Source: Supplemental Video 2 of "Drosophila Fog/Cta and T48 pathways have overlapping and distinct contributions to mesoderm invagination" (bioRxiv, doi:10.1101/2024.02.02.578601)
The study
The authors image living early Drosophila embryos to ask what two signalling pathways, Fog/Concertina (Cta) and T48, each contribute to myosin II activity and tissue shape in the ventral mesoderm around gastrulation. Cta is a maternally supplied Gα12/13 protein thought to act through RhoGEF2 and Rho1.

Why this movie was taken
It shows one embryo from a cta mutant mother (cta over a deficiency), for comparison with a control movie. Green is sqh::GFP (myosin II, two copies); magenta is Gap43::mCherry (cell membranes, one copy). Single panel: a confocal maximum-intensity projection of the apical surface of ventral mesoderm cells, with the embryo mounted ventral side up. Frames are 23.9 s apart; 141 frames, so about 56 min if none are missing. No clock is visible in the first and last frames. The legend gives a 10 µm scale bar, but none is visible in those frames.

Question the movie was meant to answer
How do the ventral cells, their apical myosin and the tissue surface behave over time in an embryo lacking maternal cta function?

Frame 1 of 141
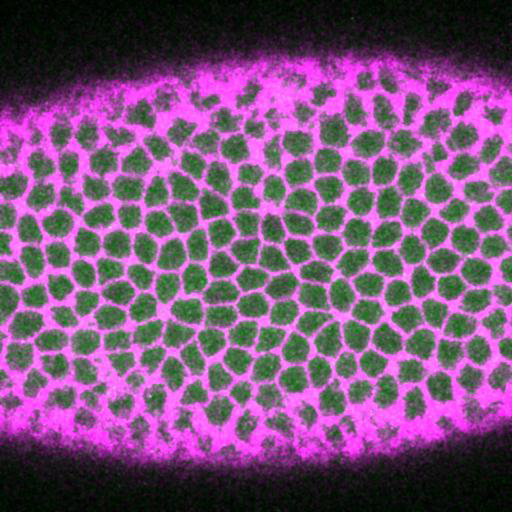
The ventral surface of the embryo is a single-layered epithelium of future mesoderm that has not yet begun to contract. In wild-type embryos, Twist and Snail switch on a contractile programme in these cells. Secreted Fog acts through G-protein-coupled receptors and Cta, while the transmembrane protein T48 helps recruit RhoGEF2 to the apical membrane. Both routes lead to Rho1, which activates Rok and thereby myosin II. Myosin then gathers across the middle of each apex, cells constrict in pulses, and tension carried through adherens junctions helps fold the tissue into the ventral furrow. Here the mother supplied no functional Cta, so the Fog branch should be crippled while T48 remains, and the movie asks how much myosin assembly, constriction and folding survives.

For now, Gap43::mCherry outlines closely packed, rounded to polygonal apices of broadly similar size, with no distinct ventral band of constricted cells and no furrow. The sqh::GFP within them is diffuse and grainy, without bright medial foci or linked cables, so most myosin is probably still cytoplasmic. This fits late cellularization or the minutes just before gastrulation. The resting state alone reveals no cta defect, since control cells would also be quiet at this stage. The smeared membrane along the flanks reflects the embryo's curvature in projection.

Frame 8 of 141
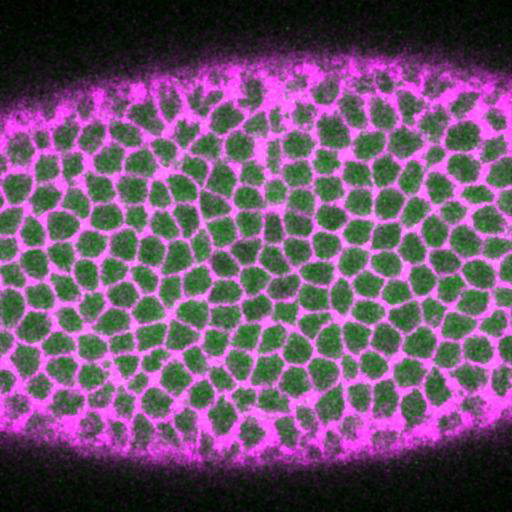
Over these nearly three minutes, the ventral epithelium remains in its quiet, pre-contractile state while its apices settle into closer contact. Sqh::GFP stays diffuse, with no persistent medial foci or supracellular fibres, so there is still no visible sign of Rho1-driven apical myosin assembly through the remaining T48 branch. Individual cells wobble in shape, but no patch or midline band shrinks progressively.

The modest change is in the surface: many apices become more angular, and Gap43::mCherry resolves into cleaner borders, especially among the flank cells that were blurred before. Domed cell tops are probably flattening and pressing together as cellularization finishes, although a slight shift of the embryo or focal plane could contribute. In wild-type embryos, similar flattening precedes ventral constriction. With no contraction yet to compare with the control, the continued quiet cannot yet be attributed to loss of Cta.

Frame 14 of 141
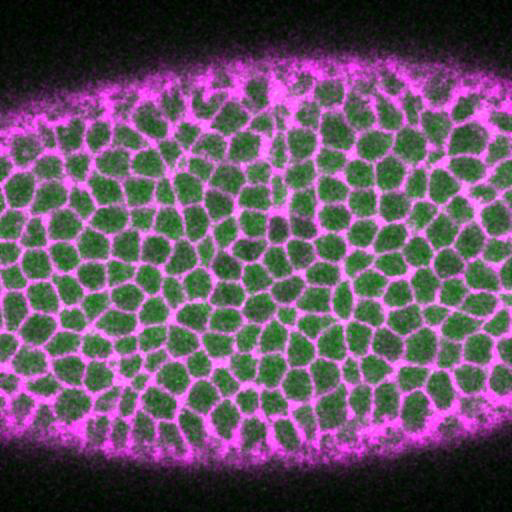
The ventral epithelium still shows no organised contraction, but apical areas are becoming less uniform. A few small cells shrink fairly steadily over these 2.4 minutes, including a lateral cell whose apex is now barely resolved and narrow cells nearer the middle. Some immediate neighbours look slightly broader. Most of these cells are isolated, although toward one flank several narrow cells line up in a short file across the embryo's short axis. None form a midline band, so the tissue remains flat without a furrow.

Sqh::GFP remains diffuse even in the shrinking cells, with no persistent medial foci or linked fibres. They may be starting weak, uncoordinated constriction with myosin below detection, or they may be squeezed passively as neighbours flatten and spread; small changes in the height of their tops could also alter the projected outlines. In other work, embryos lacking Fog or Cta constrict unevenly from cell to cell [PMC7054018], which this scatter resembles. The spread of apical areas is still close to that of a control field before myosin appears, however, so it is not yet evidence of the mutant phenotype.

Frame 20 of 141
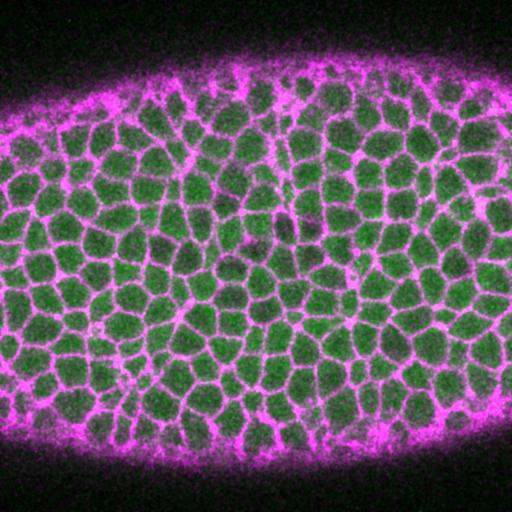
The ventral epithelium is still flattening, and its apices are becoming more unequal without any collective contraction. Over these 2.4 minutes Gap43::mCherry borders thin and straighten across most of the field as round cell tops press into polygons. This continues the earlier flattening and probably reflects loss of domed or folded apical membrane.

Several already small cells stay narrow or narrow further, including the short transverse file toward one flank, and some neighbours look broader. A few of the small apices now carry specks or tiny rings of Gap43::mCherry, probably membrane buckling or blebbing as the apex shrinks faster than membrane is removed; endocytic vesicles are another possibility. The membrane specks make active constriction of these cells somewhat more plausible, but passive squeezing is not excluded.

Sqh::GFP still forms no persistent medial foci or linked fibres, so any contractile myosin is too weak to stand out from the cytoplasmic pool. There is no midline band or furrow. Apical areas now vary by about 30% of their mean, against roughly 12–24% in control fields before myosin appears. This suggests that the inequality exceeds normal early variation, though one control is a weak reference and the narrow apices span both middle and flank.

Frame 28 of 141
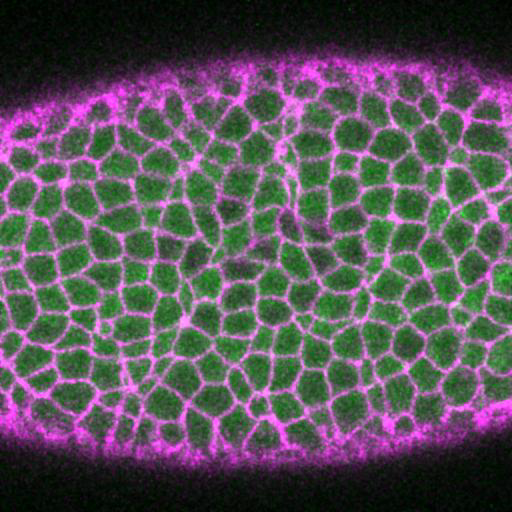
The ventral cells are still flattening and packing together, and over these 3.2 minutes their apical contraction remains local and uncommitted. Gap43::mCherry borders have thinned and straightened further, as expected if surplus apical membrane is still being taken up.

The small cells do not share one fate. A narrow cell near the middle that carried membrane rings has lost them and now has a clear, still small outline, and some of the speckled cluster toward one flank has also resolved. Another tiny apex has stayed small and now holds pale specks, possibly myosin overlapping membrane. The clearing weakens the earlier idea that membrane specks mark steady constriction; transient buckling or weak pulses that fail to hold are alternatives.

Sqh::GFP shows faint brighter patches in a few cells near one end of the field, but these are weak, fluctuate and form no linked fibres. They may be the first T48-dependent or Cta-independent myosin, though changing cell height could contribute. No midline band or furrow has appeared.

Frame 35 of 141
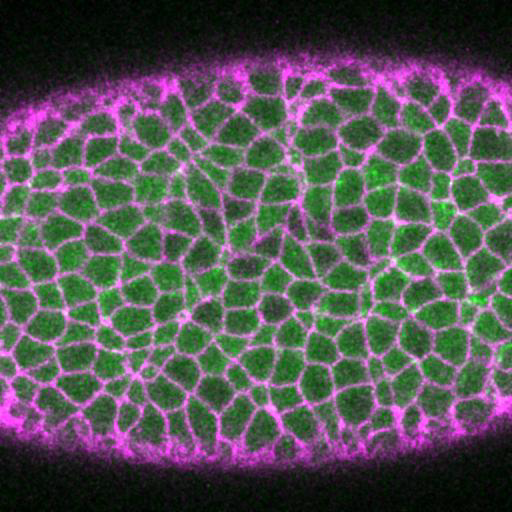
The first convincing apical myosin is now assembling, but cell by cell and in bursts rather than across a ventral band. Over these 2.8 minutes one narrow cell near one end of the field gains sqh::GFP first along a border, then as bright patches across its apex, before it weakens again. A neighbouring tiny cell flashes more briefly, and small foci or short streaks appear in a few other scattered, mostly small apices and at some cell corners. Larger neighbours keep diffuse, cytoplasmic-looking myosin.

The rise over several frames exceeds the earlier flicker, strengthening the idea that those faint patches were nascent myosin. T48 is a plausible source of residual RhoGEF2–Rho1 activity, although other Rho1 inputs could contribute. The brightest cell barely shrinks through its pulse, yet cells on both flanks have begun to move toward the middle, narrowing the field across the short axis by about 5%. Weak contraction is therefore probably already adding up across the tissue. No supracellular cable or furrow forms. Scattered first foci are not in themselves abnormal, since control myosin also starts this way.

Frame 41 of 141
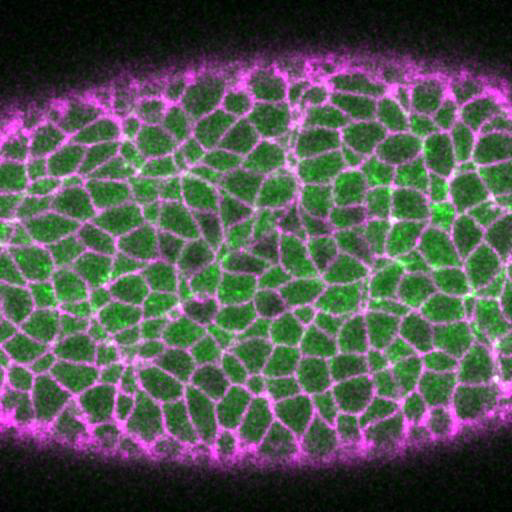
Apical myosin is now switching on in many more ventral cells, but each still pulses on its own schedule. Over these 2.4 minutes sqh::GFP foci spread from the few early cells to a loose, broad middle zone along the embryo, while cells nearer both flanks stay diffuse. That bias probably reveals the Twist/Snail mesoderm domain, where T48 could recruit RhoGEF2 without Cta.

Individual patches brighten, shift toward a corner or border, and fade over one to a few frames; the narrow cell noted earlier flares repeatedly. Larger apices now carry foci too, so small size is not a requirement for assembly. Several central cells remain dim beside active neighbours, which suggests uneven Rho1 activation, though differences in apical height could contribute. In the control, nearly every ventral cell carries medial myosin within about 3 minutes of the first foci; here many still do not.

The flanks keep moving inward and the field narrows by a further 6% across the short axis. Some apices narrow while others stay broad, and on average they become longer along the embryo's long axis, as they also do in the control. Asynchronous pulses can thus pull the whole domain together slightly, but foci meet only at some junctions and no continuous network or furrow forms.

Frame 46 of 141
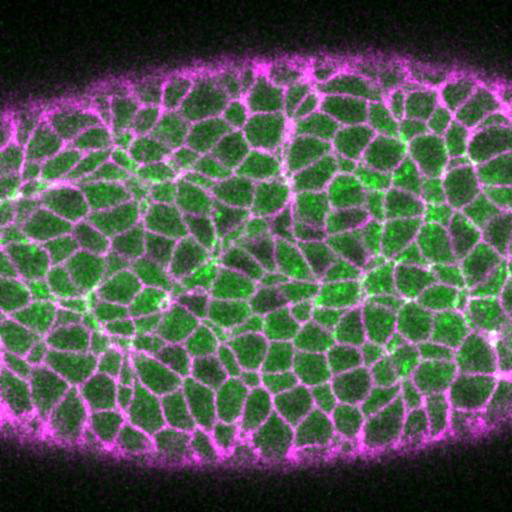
Apical contractility is growing stronger and linking up locally, and its summed effect now reaches across the tissue although the pulses remain uncoordinated. Over these two minutes sqh::GFP foci brighten in more cells of the middle zone. Near the middle, a narrow apex beside the persistently dim cells gains a bright streak. Elsewhere, patches in adjoining apices line up across shared borders and meet at vertices, making short chains a few cells long. Tension is probably now passing through adherens junctions between active neighbours, but dim cells interrupt these chains. Even so, both flanks close in on the middle at their fastest so far, narrowing the field by 6–7% across the short axis.

The narrow cell that flared earlier stays bright for most of the interval, then its compact patch breaks into weaker spots as adjacent cells brighten. Activity thus still rises and falls cell by cell, as expected if residual Rho1 input, perhaps through T48, is uneven.

Toward one flank, the transverse file of narrow apices is pressed into a dense, Gap43::mCherry-rich seam with little myosin, which favours passive squeezing there, although weak contraction could be hidden. Broad apices persist beside narrow ones, and no furrow forms.

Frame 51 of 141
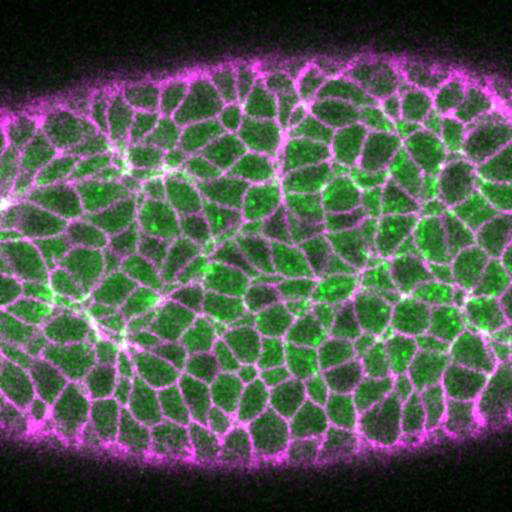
Contraction is now being held in a few small groups of cells while most others still only pulse. Over these two minutes, narrow apices toward one end of the field, on both sides of the middle zone, collapse into compact knots and a short chain where sqh::GFP and crowded Gap43::mCherry overlap. These persist and sharpen from frame to frame, and neighbouring borders converge on them, as expected if the knots pull on surrounding cells through adherens junctions. So the earlier idea that contraction is poorly held does not apply to every cell: some apices now seem to ratchet down.

At the other end, patches in narrow cells flare, spread out and sometimes re-form, while nearby apices stay broad. Separate foci also appear in several larger cells, so myosin recruitment is still widening without matching constriction. Uneven Rho1 activation, perhaps through T48, could let the stronger cells shrink and stretch the weaker ones. The dim central cells remain, the knots do not join along the midline, and no furrow forms.

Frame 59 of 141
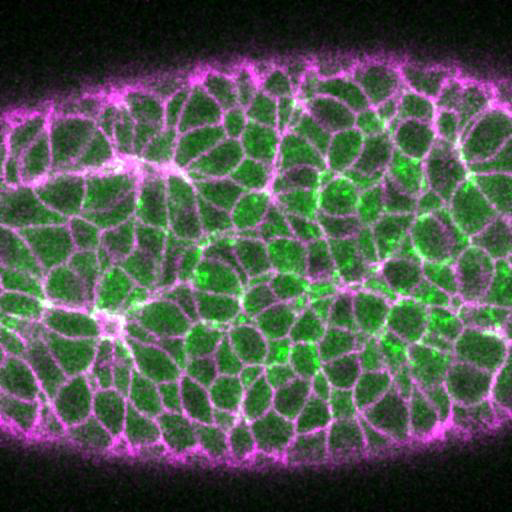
Constriction is now creasing the tissue locally, away from the midline. Over these 3.2 minutes, the two neighbouring knots on one side of the middle zone merge into a seam rich in Gap43::mCherry that extends along the embryo's long axis. On the other side, a compact knot tightens, and the surrounding cells stretch toward it like a rosette. The apices there have probably shrunk almost completely and begun to sink, drawing their neighbours in through adherens junctions. Sqh::GFP is less prominent than membrane in the seam, so crowded or folded membrane and passive pulling probably contribute too. Cells between the two sites stay broad and mostly diffuse for myosin.

Toward the other end, foci still flare and fade in individual cells. Myosin also collects in narrow cells and along borders around rounded, often dim apices, which probably bulge as their neighbours contract. Short chains lengthen near the middle but remain interrupted.

The inward movement of the flanks is slowing, to about 3% here. Since the first myosin foci the field has narrowed by roughly 20% across the short axis, so residual contractility probably pulls the domain together but stalls before it folds. No single midline furrow has formed.

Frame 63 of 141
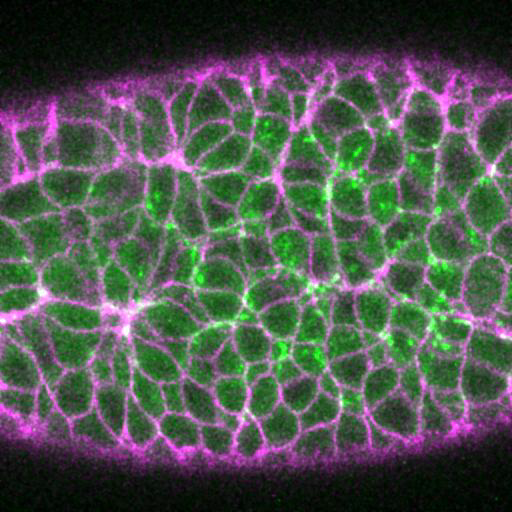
The strongest local constrictions are diverging, while the tissue switches from narrowing to lengthening. Over these 1.6 minutes the inward movement of the flanks stops, and cells begin to spread apart along the embryo's long axis, by about 2%. That is the direction of germband extension, which polarised cell intercalation in the ectoderm normally drives [PMC11081494], so outside forces may now be stretching the unfolded mesoderm.

In the rosette, the tiny apex that kept an open Gap43::mCherry outline through most of the interval closes into a bright knot at the end, with neighbours still stretched toward it; that apex has probably finished constricting or sunk. The seam across the middle zone instead thins and shortens, leaving a compact convergence point at one end. It may be relaxing or dropping out of the projected surface, so its earlier extension should not be taken as lasting furrow growth.

Elsewhere, sqh::GFP changes cells rather than building up steadily. One cell loses its medial foci as myosin lines its border, while its previously diffuse neighbour gains bright streaks. The myosin rim around a broad, dim apex breaks up. Several borders form a nearly straight line across the short axis, suggesting tension across cells, but no midline furrow forms.

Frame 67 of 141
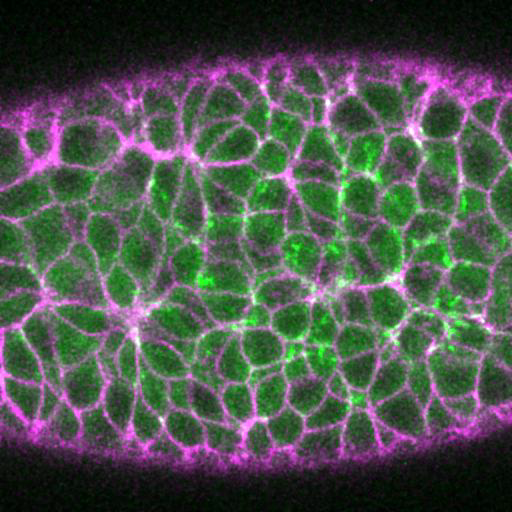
Tension is being borne increasingly along borders between cells, without collecting into a midline furrow. Over these 1.6 minutes, sqh::GFP spreads along much of the straight row of borders across the embryo's short axis, where it had been concentrated in one stretch. This strengthens the idea of tension across several cells, though whether myosin drives the alignment or is recruited by stretch is unclear. The field lengthens by another 3% along the long axis, at right angles to the row.

Medial pulses remain out of step: the streaked cell near that line stays bright without clearly shrinking, one neighbour loses its foci, and a small cell farther away gains them. Some apices can thus keep myosin, presumably through residual Rho1 input, without much net constriction, possibly because the stretching tissue resists them.

The membrane-rich seam thins, then thickens and extends again, so the earlier loosening was not lasting. Conversely, the rosette's knot becomes less compact while its neighbours stay stretched toward it, so its closure may not have been final; sinking out of the projected surface is another possibility.

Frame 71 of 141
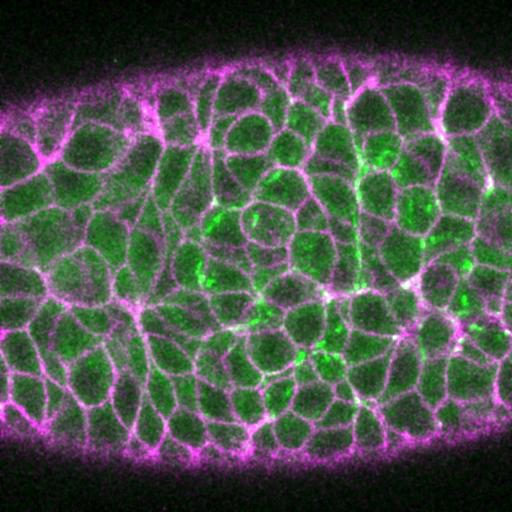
Myosin is now consolidating along the straight row of borders across the embryo's short axis, while pulses inside apices remain out of step. Over these 1.6 minutes, sqh::GFP along that row changes from thick, broken patches to a thinner, nearly continuous line, and the borders straighten, as expected for a multicellular cable under tension. A row in this orientation resembles the polarised junctional myosin of germband extension in other work, and the field is lengthening along the long axis at the same time, by a further 3%. The row may therefore belong to an extension programme rather than to furrowing, though stretch from uneven neighbours could also explain it.

The streaked cell beside the row redistributes its medial myosin toward its edge without clearly shrinking, and a nearby apex then gains streaks of its own. Several apices round up, probably as local tension changes; preparation for mitosis is possible but not shown.

The membrane-rich seam splits into separate convergence points, and the rosette's knot thins further, so these creases look unstable, though sinking remains possible. No midline furrow forms.

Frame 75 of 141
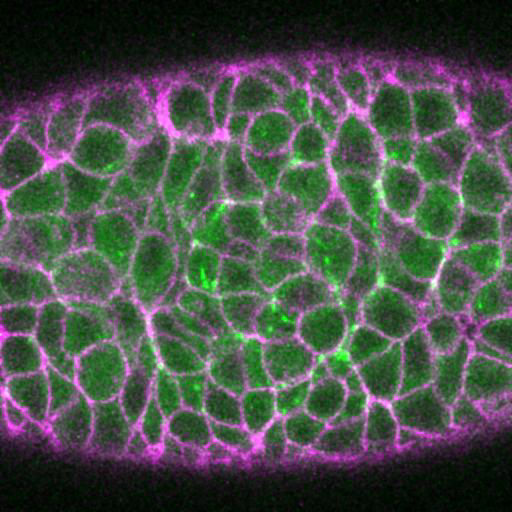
Tension along borders between cells is being redistributed: the cable that had consolidated across the embryo's short axis does not last. Over these 1.6 minutes its thin sqh::GFP line breaks into patches, and the row bends around a rounding neighbour, so the consolidation noted earlier was transient. A few cells away, a compact convergence point opens into a straighter, myosin-rich border of similar orientation. Junctional myosin thus seems to turn over as local loads change, though polarised recruitment of the germband-extension type remains possible. The field goes on lengthening along the long axis, by nearly 4%, without narrowing further.

Medial pulses stay unsynchronised. A round cell between these borders loses its foci while staying broad, and a cell on the other side of the row gains foci, then weakens. Residual Rho1 activity still looks too brief or uneven to hold most apices constricted.

Several apices bulge into broad ovals, including one between the persistent, membrane-rich convergence points of the former seam. Passive expansion beside contracted neighbours or under the lengthwise stretch is likely, and mitotic rounding remains possible. No midline furrow forms.

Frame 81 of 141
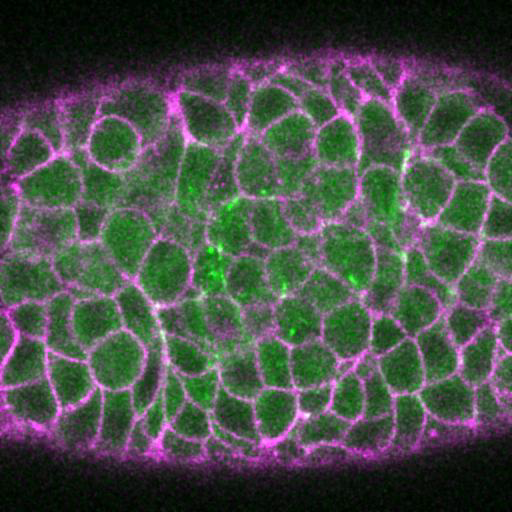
The tissue is losing junctional tension in some places while a few cells go on pulsing, and constriction still does not build toward folding. Over these 2.4 minutes the row across the embryo's short axis breaks apart. Sqh::GFP stays strong on one segment beside a rounded cell, but is lost from the neighbouring stretch. The myosin-rich border a few cells away and a bright cluster toward the opposite flank also fade. These structures therefore look like temporary load-bearing sites rather than a fixed cable.

Next to the row, a small cell gains foci and then narrows into a Gap43::mCherry-rich sliver as the adjoining round apex broadens. This favours passive expansion of that round cell, though it does not exclude mitotic rounding. The narrow cell in the middle zone keeps regenerating foci with little shrinkage.

Cells also move along the long axis, farther at one end than the other, so the field lengthens by about 5% here. This continues a stretch that began as the creases peaked. Movement of the whole embryo would shift both ends equally, so true tissue extension is the better reading, probably imposed by germband extension around the mesoderm. No midline furrow forms.

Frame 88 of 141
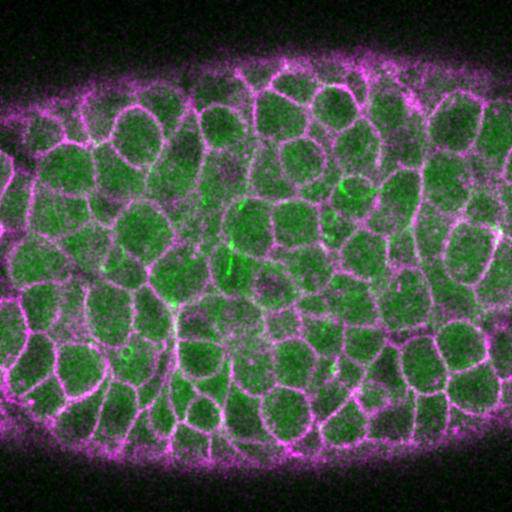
Some of the rounded mesoderm cells are now probably dividing. Over these 2.8 minutes, a broad round cell toward one flank gains a sharp sqh::GFP ring that shrinks to a small loop within about a minute and a half. Another ring in a cell nearer the middle shrinks in the same way, and a crescent along the edge of a third draws down to a bright spot. Smaller rings and arcs appear in a few other cells. Closing rings resemble cytokinetic furrows rather than medial pulses; those seen face-on suggest that some cells divide partly into the depth of the tissue. This makes mitotic rounding more likely than I allowed earlier for at least some bulging cells.

In wild-type embryos, mesoderm cells normally divide after internalisation, so mitosis at the surface would oppose late folding. The row across the short axis loses more myosin, and the seam's prominent membrane knot loosens. The repeatedly pulsing central cell redistributes its foci into a straight streak. Extension along the long axis continues but slows to about 2%, bringing the total to nearly a fifth since the creases peaked, without a midline furrow.

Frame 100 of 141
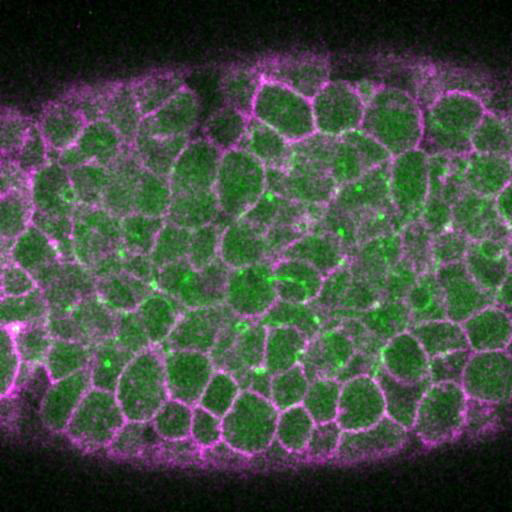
Cell division is now sweeping through much of the middle zone, and its myosin is going mainly into cytokinesis rather than apical constriction. Over these 4.8 minutes the small sqh::GFP ring noted near one flank closes to a dot within about a minute, and that dot then persists inside its cell outline. Medial pulses faded far sooner, so it is probably a midbody-like remnant of a closed furrow. Similar dots, rings and arcs multiply in the middle zone, where Gap43::mCherry outlines become smaller, fainter and overlapping, as expected if daughters separate partly in depth. Cells toward both flanks mostly keep large, sharp outlines, so this wave probably marks the mesoderm, still at the surface.

The straight central streak fades and the row across the short axis breaks up further. In other work, mitotic entry disrupts medioapical contractility in mesoderm, so division probably removes what uncoordinated tension remained. Dark gaps opening at the flanks suggest local surface dips, but no midline furrow forms.

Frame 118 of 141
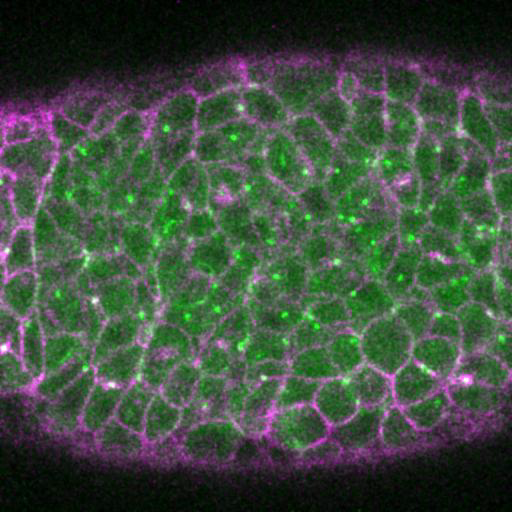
Division has now reached flank cells that had not yet divided, while the middle zone fills with small daughters. Over these 7.2 minutes, one large round flank cell gains a thin sqh::GFP line that shortens and thickens between two daughters, as expected of a cytokinetic furrow closing within the tissue plane. A nearby round cell is also replaced by two smaller ones, and a broad, dim cell beside them stays rounded, probably still in mitosis.

These late dividers may be mesectoderm, the cell file that borders the mesoderm and divides once, in a planned orientation, during axis extension [PMC12951602]. In the control, large rounded cells along the closed ventral midline divide about 34 minutes after the first myosin foci; here the flank cells do so after about 32. That fits the earlier idea that the first wave marked the mesoderm, although no fate marker confirms it.

Compact myosin dots, probably midbody remnants, now pepper the middle zone. Longer, smooth rows of borders also emerge across the short axis toward one end, with myosin on some stretches. They may be tensed by extension or by unequal divisions, or resemble the boundary cables known in ectoderm. The dark gap at one flank closes, so it was a temporary dip, and the mesoderm stays outside with no midline furrow.

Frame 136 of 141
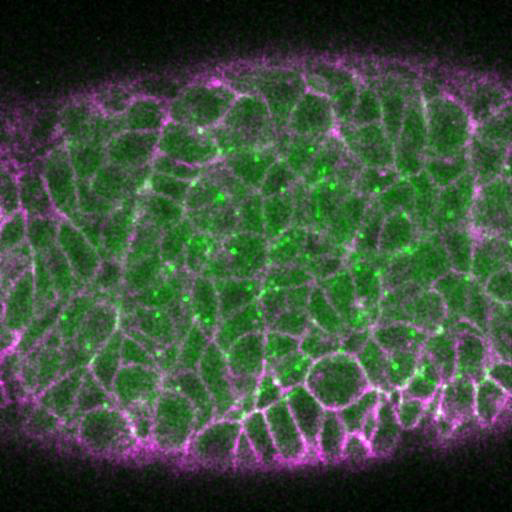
The exposed mesoderm has largely finished its division wave, and a tissue boundary is sharpening at one flank. Over these 7.2 minutes one round flank cell gains a sqh::GFP rim, then a short myosin-rich furrow separates two daughters. Another large cell briefly carries a thin myosin line but stays round and undivided, so that line may be a furrow tilted in depth or an overlapping cell.

On one side of this cell, myosin builds into two nearly parallel rows along the long axis, enclosing a file of small, narrow cells with midbody-like dots. Flankward of them, cells with strong Gap43::mCherry outlines become tall and narrow. The control forms the same arrangement at its ventral midline: small divided mesectoderm cells between myosin cables, with tall ectoderm beyond. In other work, divided mesectoderm builds such cables against the ectoderm and they prevent mixing [PMC12951602]. The strip here is therefore probably mesectoderm, left at the flank because the mesoderm still lies between the two sides. Most of its shift toward the middle is shared by the whole field, so embryo rolling explains much of it.

In the middle, small daughters and persistent myosin dots remain, without a renewed wave of medial pulsing. The main smooth row across the short axis brightens at first, then loses much of its myosin, so it too is temporary. Still no midline furrow forms.

